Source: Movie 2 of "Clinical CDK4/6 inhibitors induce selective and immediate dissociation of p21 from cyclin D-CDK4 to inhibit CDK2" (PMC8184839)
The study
The authors tether cell-cycle kinases (CDKs) to the inner nuclear membrane of living human RPE-1 cells by fusing them to a truncated lamin A (Δ50 lamin A). They photobleach a fluorescent binding partner there and follow its signal (FRAP) to study how stably it is bound, with and without drugs.

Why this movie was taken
To test acute addition of the CDK4/6 inhibitor palbociclib to already formed complexes. Cells were co-transfected with mVenus-cyclin D1, CDK4-GFP-Δ50 lamin A and mRuby3-p21 (a CDK inhibitor protein). The greyscale signal is presumably mRuby3-p21. Left panel: DMSO (control); right panel: palbociclib, 6 µM. mRuby3 was bleached at the nuclear periphery; DMSO or drug was added later, at the timepoint indicated in the movie (in the methods, about 4–5 min after bleaching). Cells were pre-treated with cytoskeleton-stabilising drugs and nocodazole to limit movement. Spinning-disc confocal; clock mm:ss, 00:00 to 17:05, 115 frames, about 9 s apart if evenly spaced. Scale bar 5 µm.

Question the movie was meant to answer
How does the mRuby3-p21 signal at the bleached nuclear periphery behave over time, before and after addition of DMSO or palbociclib?

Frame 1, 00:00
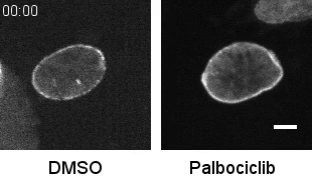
In both cells, p21 is docked at the nuclear envelope, where CDK4 fused to truncated lamin A is built in as an anchored bait. CDK4 normally pairs with cyclin D1 in the nucleus and phosphorylates Rb to push cells through G1. From other work, p21 grips both the cyclin and the kinase, helping the pair assemble while able to restrain it, whereas palbociclib occupies CDK4's ATP pocket.

The mRuby3-p21 signal traces a continuous rim around each nucleus, with a dimmer nucleoplasmic pool that probably includes free p21 and p21 on untethered partners. The neighbour beside the palbociclib-panel cell has diffuse nuclear signal without a clear rim, probably because it lacks the CDK4-lamin bait; this fits recruitment by the bait rather than p21's own affinity for the envelope. The spots inside the DMSO nucleus may be envelope folds or lamin aggregates that also hold p21.

No gap interrupts either rim, so this looks like the pre-bleach steady state, with neither treatment yet added. Bleaching will test exchange: stably held p21 should leave a lasting dark stretch, while rapidly exchanging p21 should refill it. Later drug addition asks whether palbociclib loosens complexes already formed, which could also drain p21 from unbleached rim.

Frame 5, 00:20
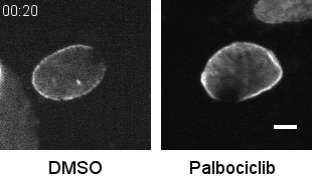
P21 remains bound along the envelope, but a stretch of it in each nucleus has now lost its fluorescence: both rims are intact through 00:15, then each has a gap at 00:20. (The palbociclib-panel cell brightens by about a fifth before the bleach, but so does its neighbour, so this is imaging and not extra p21 binding.) The laser destroyed mRuby3 rather than removing protein, so the CDK4 sites there are presumably still occupied by dark p21. Refilling would require dark p21 to leave and fluorescent p21 to replace it, or fluorescent complexes to slide in along the lamina. The rest of each rim stays bright, with no sign yet of either.

The bleached zone also bites into the nuclear interior, most clearly in the palbociclib-panel cell. Freely diffusing p21 should even out across a nucleus within seconds, so much of that interior signal may be p21 bound to envelope above and below focus, or to slow-moving internal CDK4-lamin.

Neither treatment is expected yet, so both cells are still reporting the undrugged complex.

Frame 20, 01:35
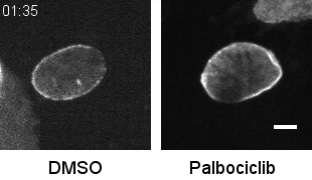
In both cells, free p21 evens out quickly, but p21 on the bleached envelope is replaced only slowly, so the undrugged complex is fairly stable without being locked. The first recovery, between 00:20 and 00:25, is diffuse: the interior shadow and the bleached edge lighten together, with no rim standing out between them. This is probably unbound p21 diffusing in, although some mRuby3 returning from a dark state could add to it. In the palbociclib-panel cell a faint rim first shows at about 00:45 and reaches only about 5% of its pre-bleach contrast with the interior by 01:35; in the DMSO cell it is barely above noise. The line appears across the gap rather than visibly creeping in from its ends, which favours p21 binding from the nucleoplasm over CDK4-lamin sliding sideways. p21 may swap alone or together with cyclin D1.

The interior shadow is still deep at 01:35, at about a third of its pre-bleach brightness in the palbociclib-panel cell, so most p21 there is probably bound and not freely mobile.

Drug is not expected yet, so any difference between the cells is baseline variation.

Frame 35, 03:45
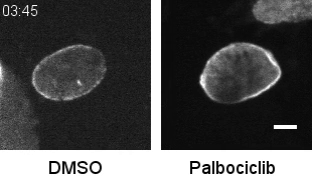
In both cells, p21 exchange at the tethered CDK4 stays slow: the bleached envelope gains only a little more signal in over two minutes. In the palbociclib-panel cell the bare stretch is a slightly clearer thin line by 03:45, at about a tenth of its pre-bleach contrast with the interior and rising by about 2% per minute. In the DMSO cell the rim regains about 4%. At such rates, p21 would take tens of minutes to turn over. The unbleached rim of the DMSO cell dims slightly; its neighbour does not, so imaging loss is a poor explanation, and slow replacement by dark p21 may contribute.

The bright rim bordering the palbociclib-panel gap ends at nearly the same place throughout, supporting an anchored CDK4-lamin bait that is not sliding in. Most CDK4 sites there are probably still held by dark p21.

The adjoining interior shadow hardly fills at all, consistent with p21 bound on out-of-focus envelope or internal CDK4-lamin. No treatment is indicated yet, so this slow drift is the baseline for judging palbociclib.

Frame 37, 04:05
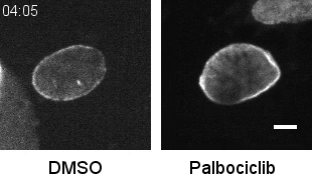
P21 exchange at the tethered CDK4 does not visibly change over these 20 s. In the palbociclib-panel cell the bleached envelope is still a thin, faint line between bright flanks that end where they did before, and in the DMSO cell the small differences along the rim are no larger than the flicker between neighbouring frames. That is what slow release predicts: if bound p21 leaves over many minutes, only a small fraction of sites would swap dark for fluorescent p21 in this time.

The unbleached rim also holds its p21 in both cells, so there is no net loss from the complexes. Neither treatment is marked yet; counted from the bleach, addition is due roughly between 04:20 and 05:20. These are therefore probably among the last undrugged frames, and a palbociclib effect would have to show as a departure from this near-plateau that the DMSO cell does not share.

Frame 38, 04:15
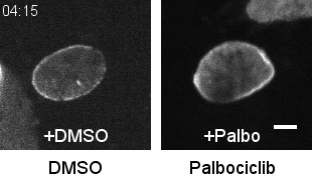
Treatment starts here: DMSO and palbociclib are both marked as added at 04:15, about 4 min after the bleach and slightly earlier than the last note estimated. The p21-CDK4 complexes show no clear response yet. In the palbociclib-panel cell, p21 still outlines the unbleached envelope, and the bleached stretch remains a faint line between the same bright flanks. The DMSO cell keeps its rim and internal spot.

The palbociclib-panel rim looks softer and a little dimmer, but that nucleus and its neighbour shifted together by more than 1 µm, so adding liquid probably moved the field and focus; this should not be read as p21 release.

How soon an effect could show depends on how quickly palbociclib mixes through the medium, crosses the plasma membrane and reaches CDK4's ATP pocket. In one proposed model it does not bind trimers that already contain p21 or p27 [PMC8596008]. If it loosens p21 that can rebind, the bleached stretch should fill faster while the unbleached rim gives up some signal; if p21 leaves for good, the whole rim should fade into the nucleoplasm. If the complexes resist, both cells should keep their slow exchange.

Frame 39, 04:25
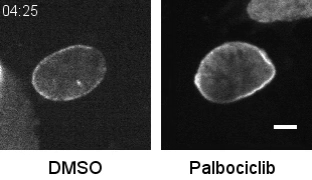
In the palbociclib cell, p21 on the bleached envelope may already be exchanging faster, 10 s after treatment. The unbleached rim is back to about the sharpness it had before addition and a little dimmer, so p21 has not been stripped from it and the softening at 04:15 was a focus shift. Yet the bleached stretch is about a quarter brighter than at 04:05, and the shadow inside it has lightened too. Refocusing alone should not do this, because the flanks did not gain. The size of the step is comparable to what the undrugged stretch gained over the preceding three minutes. It is still only a faint line, and a single time point just after the field moved is not proof.

The DMSO cell keeps its rim and internal spot, with no such step. If palbociclib is the cause, it must have reached CDK4 within seconds and begun to let dark p21 go; a continued rise here, absent in the DMSO cell, would confirm it.

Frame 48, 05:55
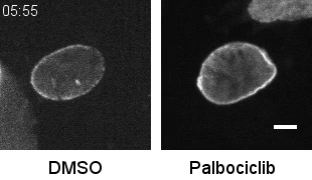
In the palbociclib cell, p21 at the tethered CDK4 is now exchanging much faster. The bleached envelope brightens at every step from 04:25, is clearly stronger by 05:05 and forms a continuous rim by 05:55, going from about 0.3 to 0.7 of the brightness of the unbleached rim. Its contrast with the interior rises about ten times faster than before addition. The gap fills along its whole length, and the adjoining interior shadow lightens in parallel, so the p21 held there is being mobilised too. The DMSO cell shows no comparable change: its bleached rim stays near 0.4 of the rest.

Palbociclib has probably reached CDK4 and weakened p21's grip, letting dark p21 leave and fluorescent p21 take its place. The unbleached rim largely persists but starts to dim, most clearly along the lower envelope beside the gap, as expected if it trades fluorescent p21 for dark p21 and p21 keeps rebinding. A focus change would not fill the gap step by step while the flanks weaken.

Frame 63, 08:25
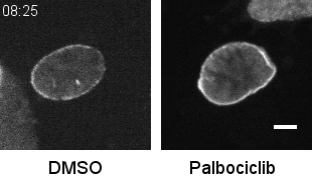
In the palbociclib cell, fast p21 exchange carries on and the bleached envelope nearly catches up with the rest. The refilled stretch climbs from about 0.7 to 0.95 of the unbleached rim's brightness between 05:55 and 08:25, with the rate easing as it approaches that level; the half-time from addition is roughly 50 s. Most of the dark p21 there has therefore been replaced. The interior shadow has also gone.

The rest of the rim remains clearly brighter than the nucleoplasm but keeps giving up signal, most clearly along the lower envelope, while the cell's total signal stays level and the neighbouring nucleus hardly changes. Imaging loss therefore does not explain it; fluorescent p21 is being shared out along the envelope. Palbociclib has not stripped p21 off, and probably speeds release while p21 keeps rebinding tethered CDK4. Passing dents in this envelope, clearest at 08:05, affect only short stretches.

The DMSO cell keeps its uneven rim and internal spot with no comparable acceleration, consistent with slow undrugged exchange.

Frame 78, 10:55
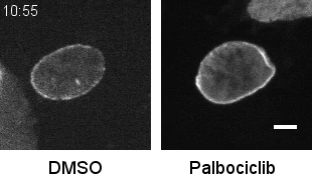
P21 in the palbociclib cell has reached a near-plateau. The bleached envelope gains nothing obvious from 08:25 to 10:55 and is now almost as bright as the unbleached rim. That rim has dimmed to about 83% of its post-bleach level. The bleach removed roughly 18% of this cell's signal, so this is close to what complete mixing of dark and fluorescent p21 would give. The neighbouring nucleus keeps its brightness to within a few per cent, so imaging loss is a minor part. Over six minutes after addition the drug has not emptied the tethered CDK4 of p21: release is probably balanced by rebinding, and few of the bleached complexes can have kept their original p21.

The rim remains uneven, in a pattern broadly like the one before bleaching, which probably reflects how much CDK4-lamin each stretch holds. The bright stretch beside the indentation looks doubled, as if the envelope were folded there. The dents along the lower envelope smooth out without a matching change in p21.

In the DMSO cell, p21 keeps its weak, patchy rim and internal spot; the bleached side is still only about half as bright as the rest.

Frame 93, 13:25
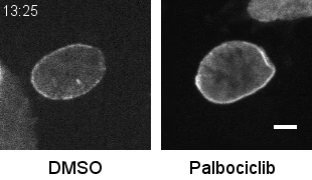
P21 at the tethered CDK4 shows no net change in the palbociclib cell over these two and a half minutes. The refilled envelope stays continuous and level with the rest, and the rim keeps the same bright and dim stretches, including the doubled fold beside the indentation. Small differences along it are no larger than the flicker between neighbouring moments.

Nine minutes after addition, a delayed collapse of p21 binding looks less likely. The simplest reading is a steady state in which faster release is matched by rebinding, though steady brightness alone cannot show how fast p21 is turning over. With the bleached stretch matching the rest, only a small drug-resistant fraction remains possible. Any p21 that palbociclib loosens could in principle reach other partners such as CDK2 complexes, but this signal cannot distinguish them.

The darker interior patches also stay put, so they are probably nuclear structure, such as nucleoli, rather than leftover bleaching.

In the DMSO cell, the bleached rim continues its slow creep, at about 1% of its original contrast per minute, with no late acceleration.

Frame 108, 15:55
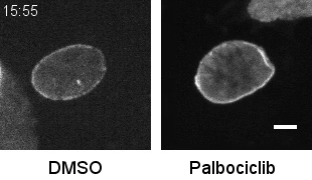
P21 holds its steady distribution in the palbociclib cell, with no net change over these two and a half minutes. Almost 12 minutes after addition, that cell still keeps p21 along its whole envelope, with the same bright fold and dimmer stretches. Slight denting of the lower envelope brings no matching loss.

The neighbouring nucleus is a useful reference: without an evident CDK4-lamin rim, its p21 stays diffuse, roughly as it might look in the treated cell if tethered CDK4 lost p21 completely. The treated nucleus is not approaching that state, so the drug's probable effect remains faster turnover. Overexpressed p21 and plentiful tethered CDK4 could favour rebinding and mask weakened affinity.

The DMSO cell's internal spot barely moves, supporting a fixed lamin structure. Its bleached rim is creeping up, but is still only about 0.6 as bright as the rest and has regained less than a fifth of its original contrast with the interior. The treated stretch, in contrast, has matched its surroundings for several minutes, although this is one cell each.

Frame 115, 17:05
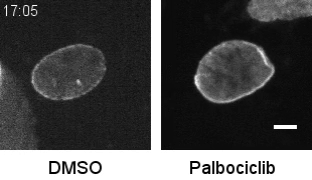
P21 ends the movie still docked on tethered CDK4 in both cells, with no net change over the last 70 s. In the palbociclib cell, the refilled envelope stays continuous and the rim still stands above the nucleoplasm almost 13 minutes after addition. The DMSO cell keeps its faint, patchy rim and fixed internal spot, and its bleached side remains clearly dimmer than the rest.

Across the movie, the undrugged complexes exchanged p21 slowly and steadily, regaining under a fifth of their rim contrast in almost 17 minutes in the DMSO cell. After palbociclib, the bleached envelope began refilling within seconds, was about half filled after a minute and matched the rest in about four. This suggests that the drug makes p21 leave already formed complexes much more readily, while p21 probably rebinds and keeps the envelope occupied. The late plateau cannot show whether turnover is still fast; a second bleach would. Nor does this signal reveal whether cyclin D1 stays on CDK4 or leaves with p21. With one cell per treatment and a weak DMSO signal, measurements from many cells are needed.

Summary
CDK4 fused to truncated lamin A is anchored at the nuclear envelope and holds p21 there, probably together with cyclin D1. At 00:00 p21 outlines both nuclei. Bleaching at 00:20 darkens part of each rim and the interior beside it. Without drug, a small diffuse signal returns within 5 s, probably free p21, but the rim itself reappears only slowly: by 04:05 it has about a tenth of its original contrast in the palbociclib-panel cell and about 4% in the DMSO cell. p21 there probably stays bound for tens of minutes. The bright flanks stay in place, arguing against sliding bait.

DMSO or palbociclib is added at 04:15. In the palbociclib cell, the bleached envelope starts to brighten at 04:25, forms a continuous rim by 05:55, nearly matches the unbleached rim by about 08:15, and then stays level to 17:05. The unbleached rim dims by about 15% while the cell's total signal holds. The DMSO cell only creeps upward. Palbociclib probably speeds p21 release from assembled complexes, while rebinding keeps the envelope occupied.

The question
Before addition, p21 at the bleached periphery recovers very slowly (00:20–04:15). After palbociclib, the bleached stretch goes from about a quarter of the unbleached rim's brightness to 0.7 by 05:55, 0.95 by 08:15 and 0.98 from about 10:30, with a half-time near 50 s and an initial rate about ten times the earlier one. After DMSO, it moves only from about 0.4 to 0.6 by 17:05, with no step at addition.

The movie supports a clear answer for these cells: p21 on existing complexes exchanges much faster after palbociclib, and nearly all bleached sites take part. However, there is one cell per treatment, the DMSO rim is weak, and the palbociclib field shifted at 04:15. p21 is not stripped from the envelope, and whether cyclin D1 leaves is not shown. In the paper's other movie, a p16 mutant on tethered CDK6 refills about half its bleached spot within 15 s, so the assay can report a loosely held partner.

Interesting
The palbociclib cell's unbleached rim dims as the bleached stretch fills. Its total signal and its neighbour stay nearly constant, and the final level, about 83% of the early one, fits a nucleus that lost about 18% of its fluorescence to the bleach. Fluorescent and dark p21 therefore probably mix across nearly all tethered CDK4. Confidence is fairly high for this cell. Test by bleaching again at the plateau to see whether turnover remains fast.

The interior beside the bleached rim stays at about a third of its original brightness until addition, then fills in step with the rim. Much interior p21 may be held on CDK4-lamin inside the nucleus or on envelope out of focus, and released by the drug in the same way. Confidence is moderate. Test with z-stacks and GFP imaging, and with a nucleus lacking CDK4-lamin.

The palbociclib cell's envelope develops a sharper indentation and a doubled bright stretch. Truncated lamin A may promote folding, concentrating bait and p21. Confidence in a fold is moderate, but low that drug causes it. Test with z-stacks, GFP imaging and lamin constructs lacking CDK4.

